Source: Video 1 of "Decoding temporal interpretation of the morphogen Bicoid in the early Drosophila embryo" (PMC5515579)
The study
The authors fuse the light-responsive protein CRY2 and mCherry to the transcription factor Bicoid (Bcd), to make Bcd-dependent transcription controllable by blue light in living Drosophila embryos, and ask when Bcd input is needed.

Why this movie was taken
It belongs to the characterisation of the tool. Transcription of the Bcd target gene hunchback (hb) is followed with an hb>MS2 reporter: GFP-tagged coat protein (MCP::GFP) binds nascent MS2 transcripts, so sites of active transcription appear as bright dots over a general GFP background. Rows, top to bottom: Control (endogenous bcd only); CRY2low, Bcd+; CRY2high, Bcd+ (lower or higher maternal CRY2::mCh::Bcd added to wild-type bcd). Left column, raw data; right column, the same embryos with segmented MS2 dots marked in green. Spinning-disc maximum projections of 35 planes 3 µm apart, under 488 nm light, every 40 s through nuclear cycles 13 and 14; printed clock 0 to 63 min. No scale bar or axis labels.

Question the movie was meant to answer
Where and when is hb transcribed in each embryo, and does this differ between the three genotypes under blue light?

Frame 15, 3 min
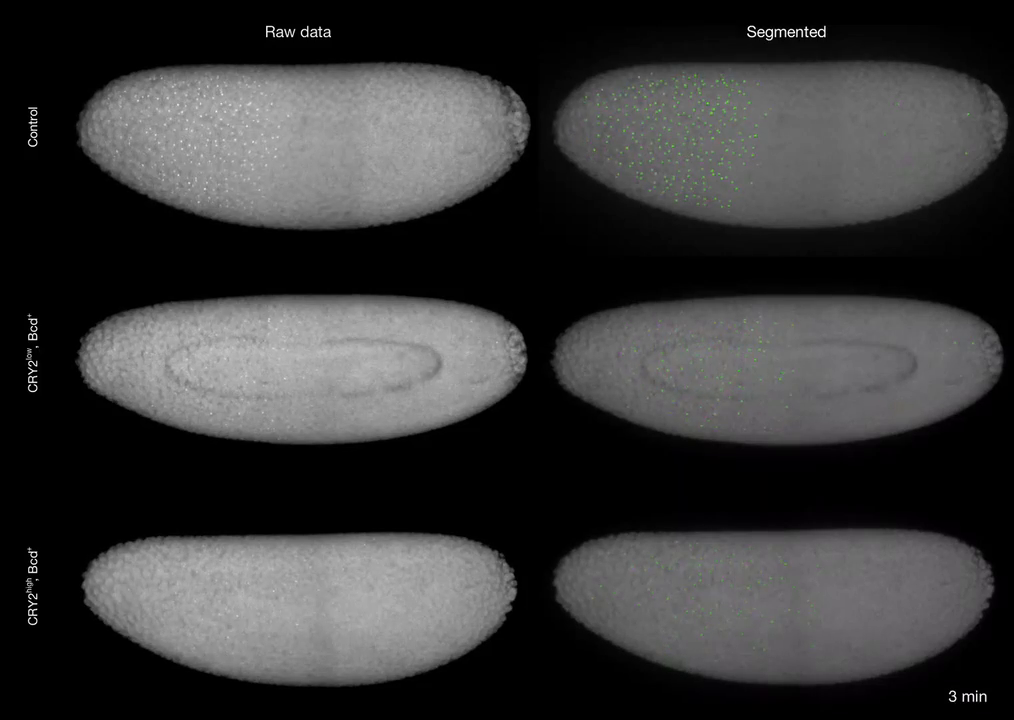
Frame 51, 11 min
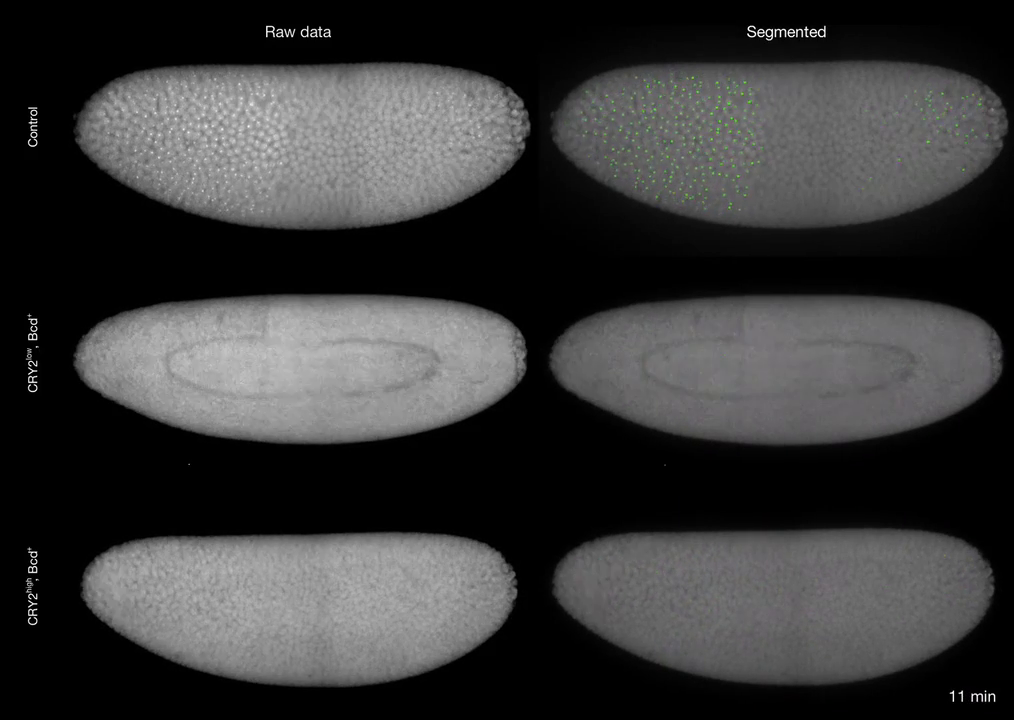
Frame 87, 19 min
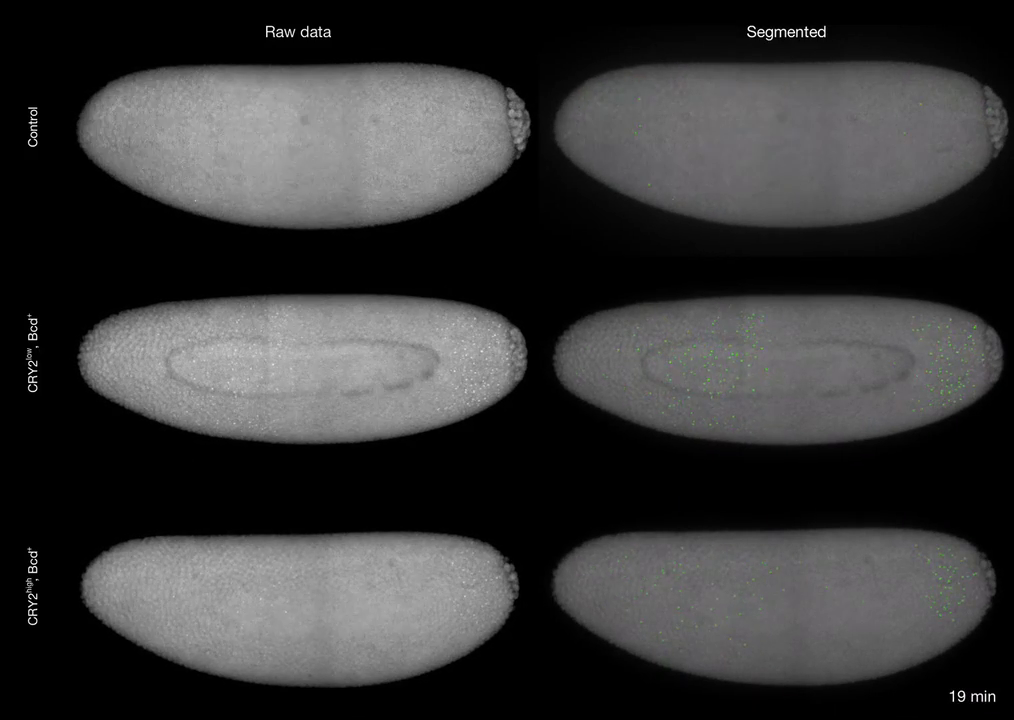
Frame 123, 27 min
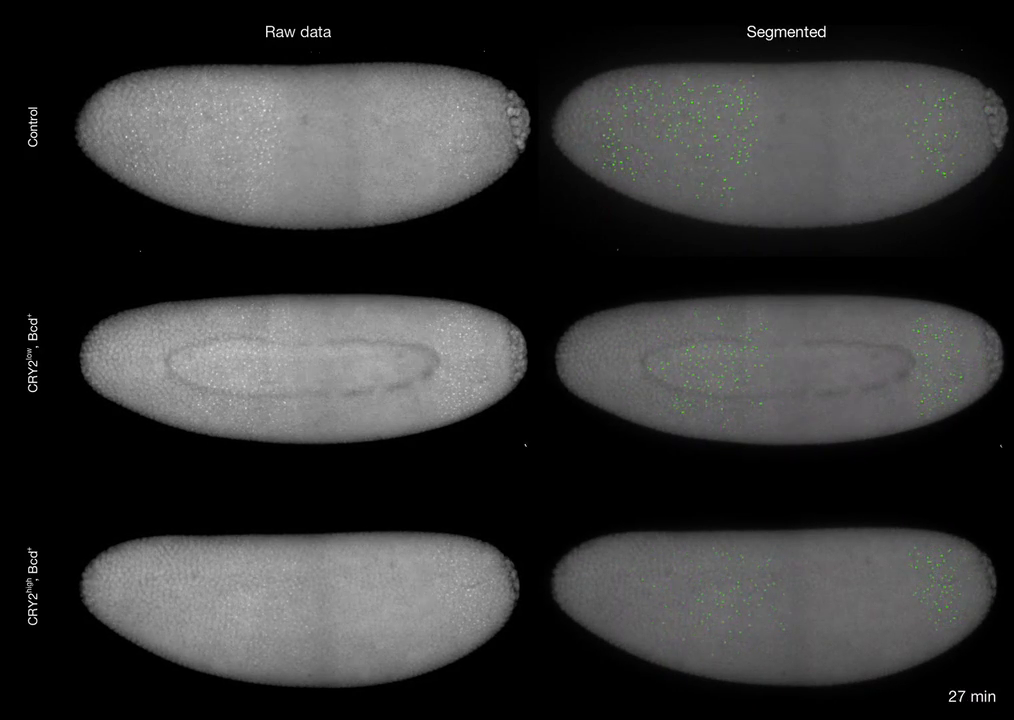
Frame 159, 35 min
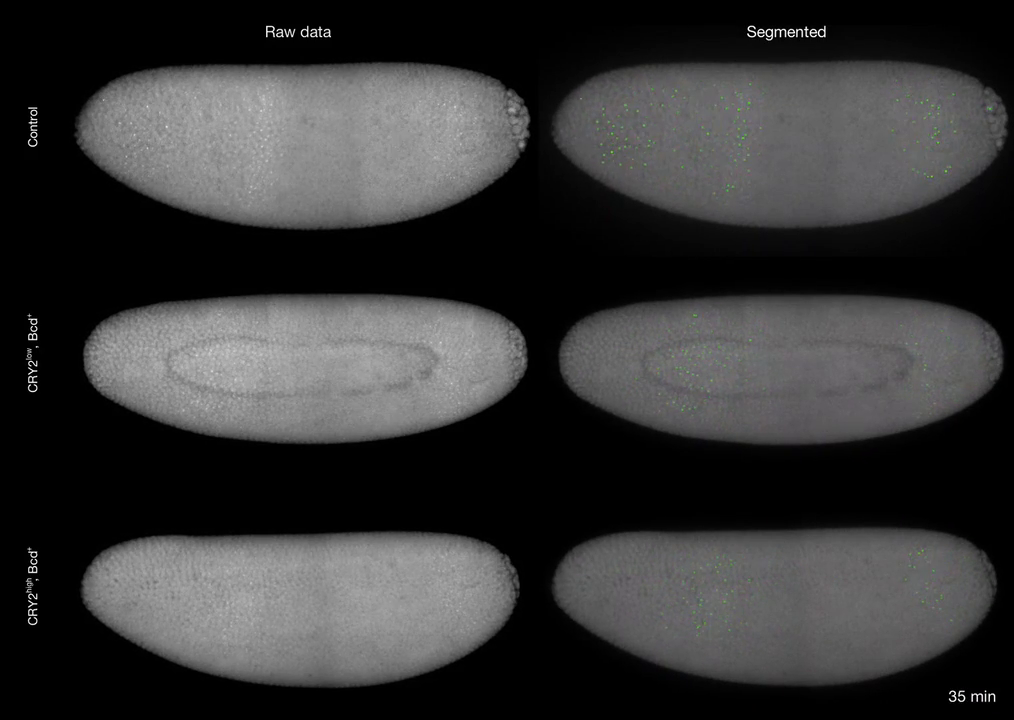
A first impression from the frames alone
CRY2high fills its posterior hb domain while the anterior stays depleted in the same embryo. Seen: by 20 to 23 min posterior MS2 sites are dense in CRY2high, while the anterior holds only a thin scatter; the control shows a full anterior before its posterior fills. Established: posterior hb depends mainly on terminal-gap inputs, not on Bcd. Inference: the posterior acts as an internal control, so reporter, polymerases and MCP::GFP work and the deficit is mainly in Bcd-driven transcription, despite wild-type bcd. This is the movie's best evidence for dominant interference. Dots are dim in both domains, so anterior losses could be partly missed detections.

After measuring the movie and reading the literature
Blue light silences front, not rear, hunchback domain
In the one fly embryo shown with a high dose of a light-disabled Bicoid, the hunchback gene fires more densely at the rear than in its Bicoid-driven front domain early in nuclear cycle 14, a contrast the authors already report and use as an internal control; how much of the front's shortfall is weak rather than absent activity remains open.

Three tests that the interpretation needs cannot be run on this movie: a dark embryo, mCh::Bcd without CRY2, and a Bcd-independent anterior reporter. A fourth, a search for missed anterior sites, came out mixed. The contrast itself is real.

Early in cycle 14, hunchback sites are denser at the posterior than in the anterior in both CRY2 embryos and not in the control: 12 of 12, 12 of 12 and 0 of 12 sampled time points in frames 87-123. CRY2high averages 7.9 posterior and 2.4 anterior dots per 1000 pixels; the control has 2.9 and 7.0. A raw-image detector agrees in order, with a smaller anterior deficit (5.0 against 8.9). Each genotype is one embryo.

The printed clock misaligns stages by about 5 min. At equal cycle-14 age, 8-10 min, the contrast persists: control 7.6 and 4.2, CRY2high 1.9 and 8.2. The posterior starts at similar age in all rows.

Several results limit the claim. Overall anterior density in CRY2high nearly meets the falling control by 15-18 min (3.1 and 4.0), through a band at 50-75% of egg length; 80-90% stays almost empty. Anterior persistence in cycle 14 is scarcely shorter. Anterior spots are dimmer than in the control. Beyond segmented dots, the CRY2high anterior holds more weak raw maxima than its posterior; nuclear texture may explain them, since the strongest are not anterior, but weak transcription is not excluded. Reduced anterior output is better supported than silence.

The posterior dots show that reporter, coat protein and polymerase work in these cycle-14 embryos. They do not show that light is the cause or that competition is the mechanism. The paper's dark and pulse experiments support the first, its ChIP and wild-type-bcd background the second.

In cycle 13 the posterior gives no such control: 34 long tracks in the control, 4 and 0 in the CRY2 embryos. CRY2 nuclei reach mitosis sooner, so a truncated late-starting domain is the likely, untested reason.

The authors report the intact posterior, call it Bcd-independent and plot it beside the anterior. PMC9019726 already cites the tool as dominant negative. Nothing in the main claim is new. What remains is a labelling point: snapshots captioned n.c.13 match frames 123-125 by eye, in cycle 14, and posterior persistence of 16-18 min exceeds a 15-min cycle. Video 2 has no MS2 and cannot test any of this.

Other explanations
1. Anterior nuclei active but below threshold, the first reader's stated refuter: not excluded, and about 20% as a major share of the segmented deficit. For: more unsegmented raw maxima in the CRY2high anterior than posterior, dimmer anterior spots than control, and a smaller gap in raw detection (5.0 against 8.9) than segmented (2.4 against 7.0). Against: control unsegmented anterior has even more maxima (13.9 and 10.4); general image texture is also higher in the head (SD 3.1 against 2.8 posterior and 2.1 middle), so nuclear texture can make them; strongest candidates are not anterior (99th percentile 10.1 and 11.8 against 13.3 posterior). Weak sites would still mean reduced output, not a different cause. Per-nucleus tracking cannot be done at this resolution.
2. Global failure of reporter, MCP::GFP or detection: rejected for cycle 14 by the dense posterior, about 3%. In cycle 13 this movie has no working internal control.
3. Clock offset: real, about 5 min; contrast survives stage matching.
4. View or curvature: may alter absolute density, including the higher posterior density in CRY2 rows; unlikely to reverse the order in both. Not separately tested.
5. Local phototoxicity or bleaching: not tested; both ends lie in the same imaged field; about 2%.
6. Constitutive rather than light-induced interference: untestable here; the paper's dark embryos argue against it.
7. The late 50-75% band as Bcd-independent hb rather than escape: untested; wild-type precedent in a check.

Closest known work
PMC5515579 (source, opened): same movie, contrast and reasoning; nothing in the main claim is left as new. What is left is a stage-label discrepancy and, for cycle 13 in this movie, lack of a working posterior control. PMC9019726 (passages opened): LEXY-exported Bcd; cites this CRY2 tool as a potent light-inducible dominant negative; hb responds within minutes; posterior hb as control not seen in the passages read. PMC3639989 (passages opened): wild type; Bcd-dependent hb shuts down early in cycle 14, PS4 and posterior hb do not need direct Bcd; no perturbation. PMC4532966 (passages opened): live hb enhancer MS2 in cycles 13 and 14; no Bcd perturbation in passages read.

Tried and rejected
Repeated frames: each time point fills three frames; every third was used. Segmentation-only artefact: order kept by raw detector. Early posterior onset in CRY2high: rejected after stage alignment. Lasting loss everywhere in the anterior: rejected for 50-75%, upheld for 80-90%. 'No reservoir of faint anterior spots', my first-draft reading from equal median maxima: withdrawn after a check. Reduced anterior persistence in cycle 14: no large difference. First tracking script failed and was corrected. Searches found nothing closer.

